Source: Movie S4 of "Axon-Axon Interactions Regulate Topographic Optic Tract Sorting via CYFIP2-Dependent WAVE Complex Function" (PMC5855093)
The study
The authors ask how retinal ganglion cell axons are sorted by their origin in the retina as they grow through the optic tract, and test the roles of CYFIP1 and CYFIP2 in zebrafish and Xenopus. CYFIP proteins were already known as partners of an RNA-binding protein (FMRP) and as members of the WAVE complex, which regulates actin.

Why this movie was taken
Fixed, antibody-stained growth cones give only snapshots, so the authors filmed the tagged protein live. Xenopus laevis embryos were injected with DNA encoding CYFIP2-GFP (green; brightness reports the amount of tagged protein), and retinal explants were cultured on laminin. The single panel shows one retinal ganglion cell growth cone, with no separate membrane or actin marker. The caption mentions no knockdown, drug or axon contact. Spinning-disk confocal, 1.6 s per frame, 51 frames; the printed clock (h:min:s.ms) runs from 0 to 1 min 20.5 s. Scale bar 5 µm.

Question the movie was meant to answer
How is CYFIP2-GFP distributed within a living growth cone, and does that distribution change over time?

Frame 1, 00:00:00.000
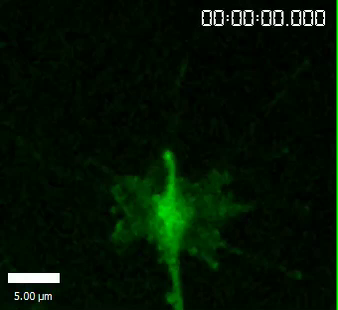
This retinal ganglion cell growth cone is the motile tip of an axon exploring laminin. The axon shaft feeds a thick central domain that, in growth cones generally, holds microtubules and organelles, while the thin peripheral lamellae and filopodia are built from actin. There, the WAVE complex, which contains CYFIP1 or CYFIP2, activates Arp2/3 once Rac-GTP binds the CYFIP subunit, and branched actin then pushes the membrane outward. CYFIP1 can instead join FMRP and block mRNA translation, but not while it sits in the WAVE complex (PMC3781321); CYFIP2 also binds FMRP and its relatives FXR1 and FXR2 (PMC3973919). Separate central and edge pools are therefore possible. The movie asks where CYFIP2-GFP sits and whether it moves within seconds.

At the start the growth cone is spread about 13 µm across, with lamellae on both sides of the axon's line. CYFIP2-GFP is strongest in the central domain and continues into a forward process about 4 µm long with a bright, rounded tip. The lamellae hold less, but with brighter patches at some margins. Several long, faint filopodia radiate outward, one of them about 8 µm straight ahead of the forward process, and some carry a spot at the far end. Without a volume marker, the bright centre may largely reflect thickness; the edge and tip spots, in thin regions, are better candidates for real enrichment. One frame cannot show whether they are recruiting protein.

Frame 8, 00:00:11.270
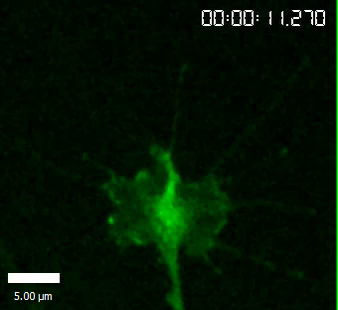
The growth cone is remodelling its edge within seconds, and CYFIP2-GFP is redistributing along with it. On one flank, a notch between two pointed protrusions fills in as the points retract or thin, and from about 8 s a narrow CYFIP2-GFP rim lines the new, smoother margin. By about 6 s the forward process has also put out a small lobe beside its tip. Protein at freshly advanced membrane fits WAVE-driven branched actin, though an upturned ruffle could brighten a thin edge too.

On the opposite flank, a compact spot sharpens and moves outward with the margin, about 1 µm between 6.4 and 11.3 s (roughly 0.2 µm/s). Actin in growth cones generally flows inward, so passive carriage on that network is unlikely; the spot probably rides the protruding membrane or is renewed there by fresh recruitment. The central pool stays bright, so any protein reaching the edge has not visibly depleted it. Several faint filopodia keep spots at their ends.

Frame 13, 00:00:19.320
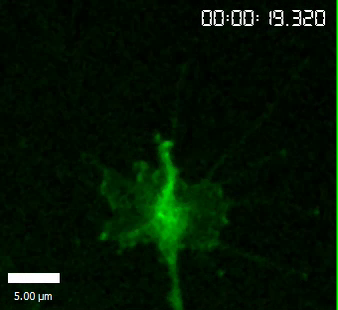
The growth cone keeps CYFIP2-GFP at a few active stretches of edge, and those stretches shift within seconds. The spot on the flank stretches into a short crescent along a rounded lobe by 14-16 s, then compacts again at the lobe's corner as the margin beside it draws in and the lobe becomes pointed. It ends about 1.7 µm from where it began, again near 0.2 µm/s, but much of that travel is now sideways along the margin. This suggests a zone of WAVE recruitment that moves with local protrusion, though a folding edge could look similar.

The forward process, whose main tip had stood still, now starts to extend. From about 13 s a bright CYFIP2-GFP cap moves about 1.2 µm ahead of the old rounded tip, which stays in place as a separate spot that can be told apart from about 18 s. The side lobe narrows to a small spot that advances about as far, slightly ahead of the cap, so two neighbouring sites are growing together. The new cap therefore was probably recruited to the moving membrane while the old tip's protein stayed behind.

Near the process's base a small rounded lobe with a CYFIP2-GFP rim rises. On the opposite flank, the rim is continuous at about 14 s, then breaks into patches as that edge becomes uneven. Several filopodial tip spots barely move, so edge turnover is local. The centre stays bright.

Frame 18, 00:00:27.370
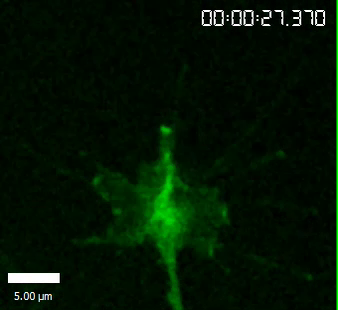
The growth cone is holding CYFIP2-GFP at its advancing tip while replacing broad lamella with narrow protrusions nearby. The forward process extends steadily by about 1.4 µm (near 0.17 µm/s), and its cap stays bright. The stretch just behind it dims, so the cap is now clearly separate from the old tip spot, which has not moved and is still bright. That separation weakens thickness as the sole explanation for the tip signal and suits local retention or renewed recruitment of WAVE complexes at growing membrane. The stationary spot needs another account: probably a docked CYFIP2 particle, perhaps with RNA, an adhesion or a local thickening. The side spot is overtaken by and joined to the cap by about 24 s.

On the flank with the travelling spot, the lamella draws in and the pointed lobe becomes a thin spike. The spot stays at its end until about 26 s, then spreads into weaker signal as the spike lengthens, so enrichment there is temporary. Probably bundled, filopodium-like actin is taking over from a branched network, though actin is unseen. Near the process's base, the rimmed lobe flattens into a dim veil and loses its rim, perhaps a ruffle settling. The central pool persists.

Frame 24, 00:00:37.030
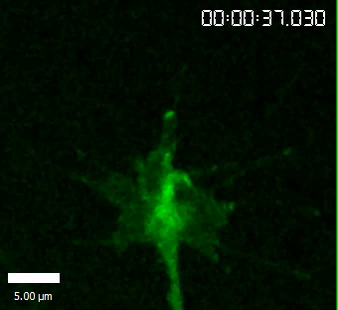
The growth cone is still advancing behind its CYFIP2-GFP cap while a second enriched structure forms near the process's base. The forward process gains about 1.5 µm at a steady 0.15 µm/s. Its cap narrows and tilts but stays much brighter than the neck behind it, so tip enrichment has outlasted several micrometres of growth, which favours continual retention or renewal over a passing patch. The stationary spot still marks where the tip stood at the start, so the cap and this spot are two separate, lasting accumulations.

Beside the base, a small projection at 29-31 s brightens and bows outward from 32 s, becoming a hooked band about 2 µm long by 37 s, continuous with the central pool. It may be WAVE-rich membrane starting a new lobe, but a folding ruffle or central cytoplasm pushing sideways would look similar.

Meanwhile, margin spots on one flank fade as its lobe tapers to a point and the whole lamella there draws in, and the thin spike below dims. The opposite lamella mostly holds its ground, advancing clearly only at one corner, by about 0.8 µm, with a small CYFIP2-GFP spot at its tip. Enrichment and protrusion coincide there too.

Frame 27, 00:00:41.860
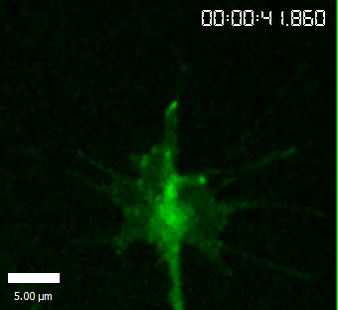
The growth cone is sorting CYFIP2-GFP to a second growing tip. The hooked band beside the process's base straightens into a finger: its end moves outward about 1.5 µm (near 0.3 µm/s), while its shaft dims and the signal compacts into a terminal spot. This weakens the idea of central cytoplasm simply pushing sideways, since that should fill the shaft too. Local recruitment or retention of WAVE complexes fits better, though a ruffle narrowing as it folds could also concentrate signal.

The forward process keeps its pace, gaining about 0.9 µm, so the new finger does not stop it. Its cap stays bright but stretches along one slanted side of the tip, where the process meets the faint filopodium ahead of it. The protrusion is probably growing onto that filopodium's shaft.

On the finger's flank, a margin spot moves out about 1 µm by 40 s, then fades into a thin, dim projection, again showing that tip enrichment can be brief. Across from the finger, the lobe's margin gathers beadlike patches, suggesting patchy recruitment or small folds.

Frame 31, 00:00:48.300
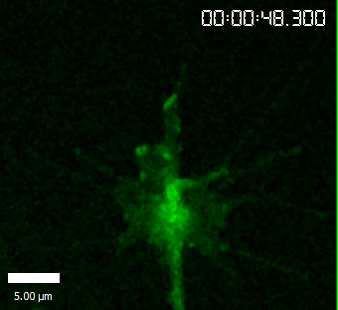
The growth cone keeps CYFIP2-GFP on the end of its side finger while the finger lengthens, then appears to let it disperse. The compact tip spot moves outward about 1.5 µm by 46.7 s (near 0.3 µm/s) with a dim shaft behind it, so WAVE retention or renewal at the moving tip still fits best. At 48.3 s the spot has become a dim streak reaching farther out, much like the earlier spike; a single frame cannot show whether the protein was released or the tip left focus. The finger's base thickens and brightens, probably as central cytoplasm enters or a small ruffle forms there.

On the lobe across from the finger, beadlike patches resolve into a bright corner cluster about 1 µm farther out, suggesting that patchy recruitment is consolidating at a protruding corner.

The forward process gains only about 0.6 µm and slows from about 45 s. Its slanted cap loses roughly a quarter of its peak brightness over the same seconds, so advance and enrichment begin to fall together, as expected if protrusion there depends on WAVE. Behind the cap the neck widens slightly and gains weak edge signal, perhaps a new small veil.

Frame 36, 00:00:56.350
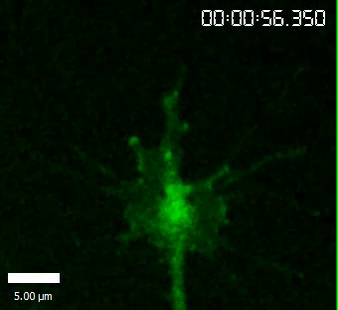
The growth cone is shifting CYFIP2-GFP away from its stalled forward tip while other sites keep or gain it. The forward process creeps only a few tenths of a micrometre, then stops at about 52 s. Its already fading cap largely disperses between about 50 and 53 s, leaving weaker spots at the base of a thin filopodium. Loss of enrichment thus closely accompanies the stall, as expected if WAVE recruitment and protrusion depend on each other, though a focus change could contribute and the movie cannot show which fails first. From the neck, a new small spot buds sideways by about 0.6 µm, probably a new protrusion site. The stationary spot farther back does not fade, so the loss is specific to the tip.

On the lobe across from the side finger, the corner cluster compacts into one round spot and moves outward about 1.2 µm (near 0.15 µm/s). The membrane behind it narrows into a beaded stalk, so a broad lobe is again giving way to a spike with CYFIP2 at its tip.

The side finger stops lengthening and its thick base shrinks back, yet a small spot returns at its end by 53 s, so the earlier loss was not lasting. On the lamella below it, weak rim patches appear.

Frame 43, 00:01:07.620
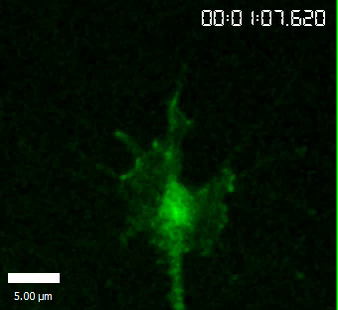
The growth cone is building local lamella on both flanks of its stalled forward process, and CYFIP2-GFP is moving from single tip spots onto these wider margins. The round spot on the beaded stalk loosens from about 58 s, dims and forks, then becomes a rod reaching about 1.7 µm farther out. Beside the stalk, the lamella spreads outward by nearly 2 µm, with a narrow CYFIP2-GFP rim along its edge from about 61 s, and a new spot forms where it meets the neck. A thin, spreading margin fits WAVE-driven branched actin, though a fold could add brightness. The rear part of the same flank draws in slightly, so the gain is mostly a shift of lamella forward.

On the opposite flank, the side finger merges with the lamella below it into a broad lobe with a pair of spots at its outer corner. Spikes and lamellae thus interconvert in both directions.

The forward process does not advance; its tip thins to a point without a cap, consistent with continued loss of recruitment. Its sideways bud becomes the corner of a small, weakly rimmed veil. The stationary spot in the neck and the central pool both remain bright.

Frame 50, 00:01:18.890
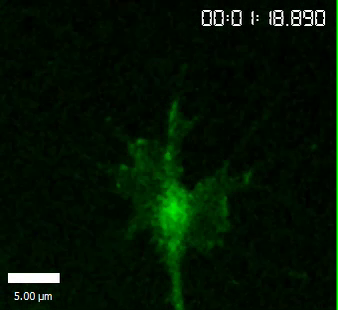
The growth cone is again moving CYFIP2-GFP onto advancing side membrane while its forward process begins to withdraw. Beside the neck, lamella fills the space along the base of the rod-bearing spike, advancing about 1.5-2 µm. The curved rim there breaks up, and by 77-79 s CYFIP2-GFP sits as small patches on the new corners. The rod becomes a spot that rides the spike's end outward while dimming, so protrusion can continue as visible enrichment falls.

On the opposite lobe, the paired spots separate: one fades into a short spike, while the other moves out about 1.8 µm at a steady 0.16 µm/s, stretching into a streak by 77 s. This again suggests WAVE retention or renewal at a moving tip. Below it, a rim sharpens on a margin that hardly advances, so enrichment alone does not guarantee protrusion, though a small fold is possible.

The forward tip regains no lasting cap, draws back by about half a micrometre, and its veil dims, as expected if membrane no longer pushed by actin assembly gives way. The stationary spot persists in the neck, and the central pool persists without moving forward.

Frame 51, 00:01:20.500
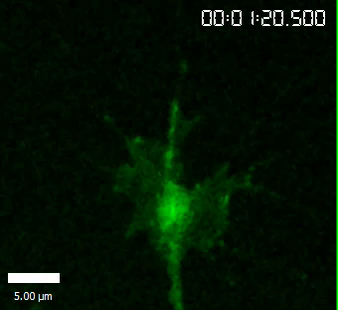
The growth cone changes little in this last 1.6 s, so only the fastest part of the system, CYFIP2-GFP at the edge, can be read. On the lobe bearing the outer streak, the rim on the nearly stationary margin shortens into a compact streak, while the outer streak breaks into small spots where faint filopodia diverge. Across the growth cone, one of the patches on the newly advanced corners spreads into weaker signal. Each is a single-frame change, so a small focus shift could contribute, but all fit the earlier turnover. The forward process, now a narrow strand, neither advances nor regains its cap. About 3.5 µm ahead of it, the tip of the forward filopodium still carries a faint spot where it stood at the start, so this filopodium is probably anchored to the laminin.

Over the whole movie, CYFIP2-GFP forms a lasting central pool, partly reflecting thickness; a changing edge pool that often accompanies protruding tips for roughly 5-40 s; and one compact spot that stays at the process's original tip position for all 80 s while the tip grows past it. The edge behaviour suggests local WAVE recruitment and release, and the fixed spot suggests a separately held store, but without actin, RNA or volume markers the movie cannot prove either.

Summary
A growth cone steers by rebuilding its actin edge; in other work the CYFIP-containing WAVE complex, activated by Rac, drives Arp2/3 to branch that actin. Here CYFIP2-GFP formed a lasting central pool and a small, shifting edge pool. The forward process stood still for about 12 s, then grew about 5.5 µm by 52 s, steadily near 0.16 µm/s until 45 s, behind a bright cap. The cap separated from the original tip spot, which stayed in place for the whole movie while the tip grew past it. From about 29 s a band beside the process's base became a finger, its CYFIP2-GFP compacted into a terminal spot by 42 s that moved outward until 47 s. The forward process slowed from about 45 s as its cap dimmed, stopped at about 52 s as the cap dispersed, and later drew back by about half a micrometre. The two flanks took turns: the flank with the first travelling spot spread until about 25-29 s and then shrank, while the opposite flank shrank until about 23 s and had rebuilt by about 55 s. From about 56 s new local lamella, rims and spots formed on both sides. The central pool neither emptied nor made a lasting move forward. Protrusion thus passed between competing sites, and edge CYFIP2 probably reflects local WAVE recruitment and release, though actin was not seen.

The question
CYFIP2-GFP is strongest in the central domain and axon shaft, weak across the lamellae, and concentrated in patches, rims and tip spots at parts of the periphery, plus one fixed spot within the forward process. The edge pattern changes within seconds, while the central pool and the fixed spot persist. The movie answers the change over time clearly for this one growth cone: compare the capped process at 27 and 42 s with its capless tip at 68 and 81 s, and the finger's spot at 42 s with the broad lobe at 68 s. It answers true enrichment only partly. The centre is thick and folds can brighten an edge, although tips brighter than their own shafts (27, 42 s) are hard to explain by thickness alone. It does not show whether CYFIP2 causes protrusion.

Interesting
1. CYFIP2 enrichment and advance are coupled at the forward tip but not everywhere. The cap and the speed fell together between 45 and 53 s, yet a rim sat on a nearly still margin at 77-81 s, and a spike advanced while its spot dimmed. WAVE may be present but inactive, or another actin assembler may take over. In other work, tip levels of the actin regulator ENA also matched movement in some Xenopus retinal filopodia but not others (PMC5626553). Moderately sure; co-image actin and a Rac activity sensor, and measure CYFIP2 exchange by FRAP.

2. One CYFIP2-GFP spot moved less than 0.5 µm in 80 s while membrane, lamella and cap moved around it. In a companion movie of this study, a CYFIP2-GFP spot travels with an RNA granule in an axon, so this may be a docked RNA-protein particle; an adhesion or a thickening is also possible. Sure of the spot, unsure of its nature; label RNA, an adhesion protein and volume, and bleach the spot to see whether it exchanges.

3. The forward process grew along a filopodium whose tip stayed within about 0.2 µm, closing the gap from about 8 to 3 µm, and its cap slanted onto the shaft from about 40 s. It was probably guided by an anchored filopodium. Moderate confidence, since the shaft is faint but can be followed; add a membrane marker and an adhesion marker, then cut the filopodium with a laser.

4. CYFIP2 marks the tips of spikes and filopodia, and spikes and lamellae interconvert. WAVE might seed spikes from branched networks, as proposed for worm dendrite branches, where it recruits Ena (PMC8290545), or be left over as lobes narrow. Fairly sure of the spots, unsure of their role; image with Ena/VASP and a volume marker, comparing a CYFIP2 mutant that cannot bind Rac.

